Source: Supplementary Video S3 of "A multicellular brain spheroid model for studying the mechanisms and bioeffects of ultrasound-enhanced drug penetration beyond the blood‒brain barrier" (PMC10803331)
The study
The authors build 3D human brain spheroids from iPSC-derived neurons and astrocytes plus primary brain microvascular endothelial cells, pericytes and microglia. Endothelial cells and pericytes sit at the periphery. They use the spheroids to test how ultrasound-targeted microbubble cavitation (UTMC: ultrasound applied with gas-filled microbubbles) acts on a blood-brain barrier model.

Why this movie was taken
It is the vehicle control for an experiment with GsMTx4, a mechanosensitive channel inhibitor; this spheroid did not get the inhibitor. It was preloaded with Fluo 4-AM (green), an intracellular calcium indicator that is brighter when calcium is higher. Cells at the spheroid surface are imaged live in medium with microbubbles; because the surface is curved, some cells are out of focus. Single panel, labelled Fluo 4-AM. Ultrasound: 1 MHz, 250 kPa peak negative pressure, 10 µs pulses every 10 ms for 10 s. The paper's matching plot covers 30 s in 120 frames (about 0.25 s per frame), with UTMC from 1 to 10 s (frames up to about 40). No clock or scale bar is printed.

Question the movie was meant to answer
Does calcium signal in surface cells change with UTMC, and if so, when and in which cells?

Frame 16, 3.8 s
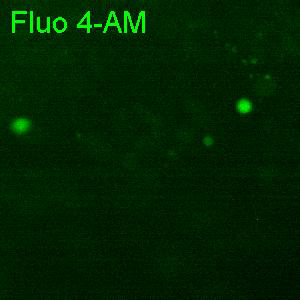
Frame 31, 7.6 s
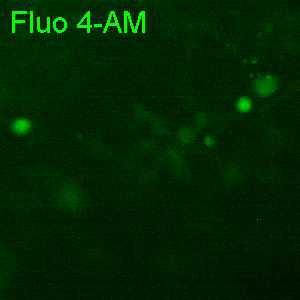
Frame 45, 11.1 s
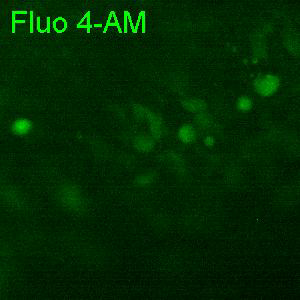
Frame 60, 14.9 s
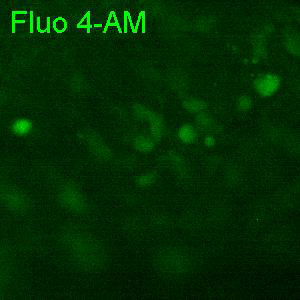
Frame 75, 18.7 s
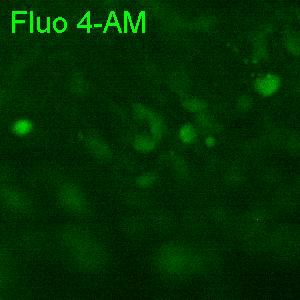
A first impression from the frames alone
Possible hidden outward calcium wave: later onsets sort by distance from one early defocused responder. Seen: this cell rises near 6.3 s. Three separate cells around it (a defocused cell at the field edge, a large defocused cell, and the elongated cell beside the central group) each lie about a fifth of a field width away, in different directions, and all rise at about 11-12.5 s. Two cells about two fifths of a field width away, again in different directions, become visible near 14.4 s. Rough reading by eye gives the same order of speed for both sets, a few hundredths of a field width per second, with the outer step perhaps faster. Inference: this could be a radial ATP or gap-junction wave centred on one bubble-hit cell, masked by independent sources elsewhere; the notes reported no clean wavefront. Known: intercellular waves recruit cells in order of distance. Against it: few cells, the centre was chosen after the fact, and a small central cell at intermediate distance responds earlier, near 8.6 s, while a dim cell beside the distant bright body responds much later, near 20 s.

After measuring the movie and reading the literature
No calcium wave shown from this early cell
Calcium rises around one early-responding cell are real, but only 6 of 13 nearby responders fit a wave leaving it and 7 do not, so across all 34 measured sites response time does not follow distance from that cell.

What cannot be tested comes first: there is one vehicle movie, no bubble channel and no blocker, so cause and messenger stay open. A seed wave joined by only half of nearby cells would usually be missed (power 21%).

The first reader saw one defocused cell light up near 6.3 s, three equidistant cells near 11-12.5 s and two farther ones near 14.4 s, and proposed a hidden calcium wave. These readings hold: 6.2 s for the seed, then 11.0, 11.3 and 12.4 s at 57 px, and 13.4 and 14.9 s at 114-122 px.

The wave is not supported. Of 13 nearby responders, 6 fit its speed and 7 do not: six are too early and one, at 73 px, waits until 20.4 s. Three other sites brighten within about a frame of the seed. Over all later responders onset does not rise with distance from it (rho -0.11, p 0.71), and shuffled data show a similar ring pattern 99% of the time. Rise direction inside five target cells is outward in two, inward in two and flat in one. The test does detect an injected wave when all local cells join, and 74% of the time when three quarters do.

The image steps at frames 25-26, and in the inhibitor movie at frames 28-29. I infer that ultrasound starts there, near 6 s, not at the plotted 1 s. Then 33 of 34 onsets fall inside the exposure, or 33 of 35 with one excluded late cell. Scattered, continuing bubble hits can explain late cells without a messenger.

Onsets are not fully random in space. Among 25 late sites, onset rises with distance from 5 of 9 early sites, best from a central-right cell (rho 0.60, corrected p 0.0075). It survives leave-one-out and sharpness correction. Against it, the corrected p within 130 px is 0.065, late-only neighbour similarity is p 0.07, the trend fades beyond 60 px for three other central or right-hand cells, the nearest cell lags 3 s, and the excluded late cell lies only about 100 px away. A bubble or acoustic gradient is my preferred cause; transmission is untested. The inhibitor movie has too few responders.

The paper reports only mean fluorescence (Fig. 4B, C). Calcium expanding to neighbours after cavitation is already described in brain endothelial monolayers (PMC13139967). The proposed wave is an after-the-fact pattern; the central order is a weak lead for bubble imaging with apyrase or gap-junction block.

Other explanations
1. Radial wave from the seed. For: 6 of 13 local sites; outer-cell gradients point outward (2 of 5). Against: 7 of 13, rho -0.11, p=0.71, simultaneous sources. A subset wave is not excluded. 0.08.
2. Outward recruitment from the central-right group. For: late onset rises with distance from 5 of 9 early sites at p<0.05, best c12 (rho 0.60, max-corrected p=0.0075, 25 late sites); grid-max p=0.029; leave-one-out 0.57-0.67; partial given sharpness 0.52, p=0.008. Against: 4 of 9 early sites do not reach p<0.05, including seed and left edge; within 130 px the corrected p is 0.065; right-side cells alone p=0.16; beyond 60 px, c1, c20 and c31 fall to 0.25-0.32, not significant; c7 16 px from c12 lags 3 s; excluded c25, about 100 px away, rises only near 24 s; Mantel rho only 0.13, p=0.038. The early/late cut-off was mine. 0.2.
3. Graded or patchy bubble/ultrasound dose. For: bubbles cluster on the surface (S1); angled transducer (Fig. 4A). Against: no bubble channel in S3; no linear x or y trend of onset (rho -0.08, 0.00). 0.6.
4. Motion, focus, haze or segmentation. For: image step at frame 25, drift; weak frame-25/26 sites may be affected; bottom-right quartet may share haze. Against: main rises are sustained, 10-70 grey levels and mostly later; sharpness does not predict onset (rho -0.24, p=0.18), merging the quartet leaves rho 0.66. 0.12.

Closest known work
Nearest opened: PMC13139967. Brain endothelial monolayer (bEnd.3) with microbubbles: under long pulses a local calcium response about 7 s after start expands to neighbours by 10 s; short pulses give a more uniform sustained rise; intercellular waves are discussed. Same: spread within seconds under bubble cavitation. Differs: 2D flow channel. What would be left as new: only a 3D spheroid setting, and the spread is not established here.
PMC8058710 (opened): single cavitation bubble, ATP and P2X in isolated cells; cites earlier neighbour-to-neighbour signalling after laser exposure.
PMC5640625 (opened): astrocyte waves, 22.6 and 9.3 µm/s; no ultrasound, and no scale here to compare.
PMC12111609 (opened): single-cell ATP release after UTMC; no calcium mapping in the passages read.
PMC12036883: title and opening only, ATP release by UTMC.
PMC2670760 (Kumon 2009, real-time calcium imaging of sonoporation): not readable, known only from a citation; by title the likely nearest precedent.

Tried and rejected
Seed-centred order over the whole field, within 130 px and in late cells: null. Ring pattern in shuffles: common. Within-cell direction: mixed. Background annuli round the seed rise together at 25-80 px, no moving front. Onset along x or y: none. Distance from field centre: rho 0.31, p=0.12, none given c12 distance. Onsets tested for uniformity over the exposure: KS p=0.11, not distinguishable from uniform. The cell list is hand-curated: weak edge peaks omitted, sub-parts of large and elongated cells merged, c25 dropped because its fit failed, which favours the central-order reading. First script failed on a missing module.

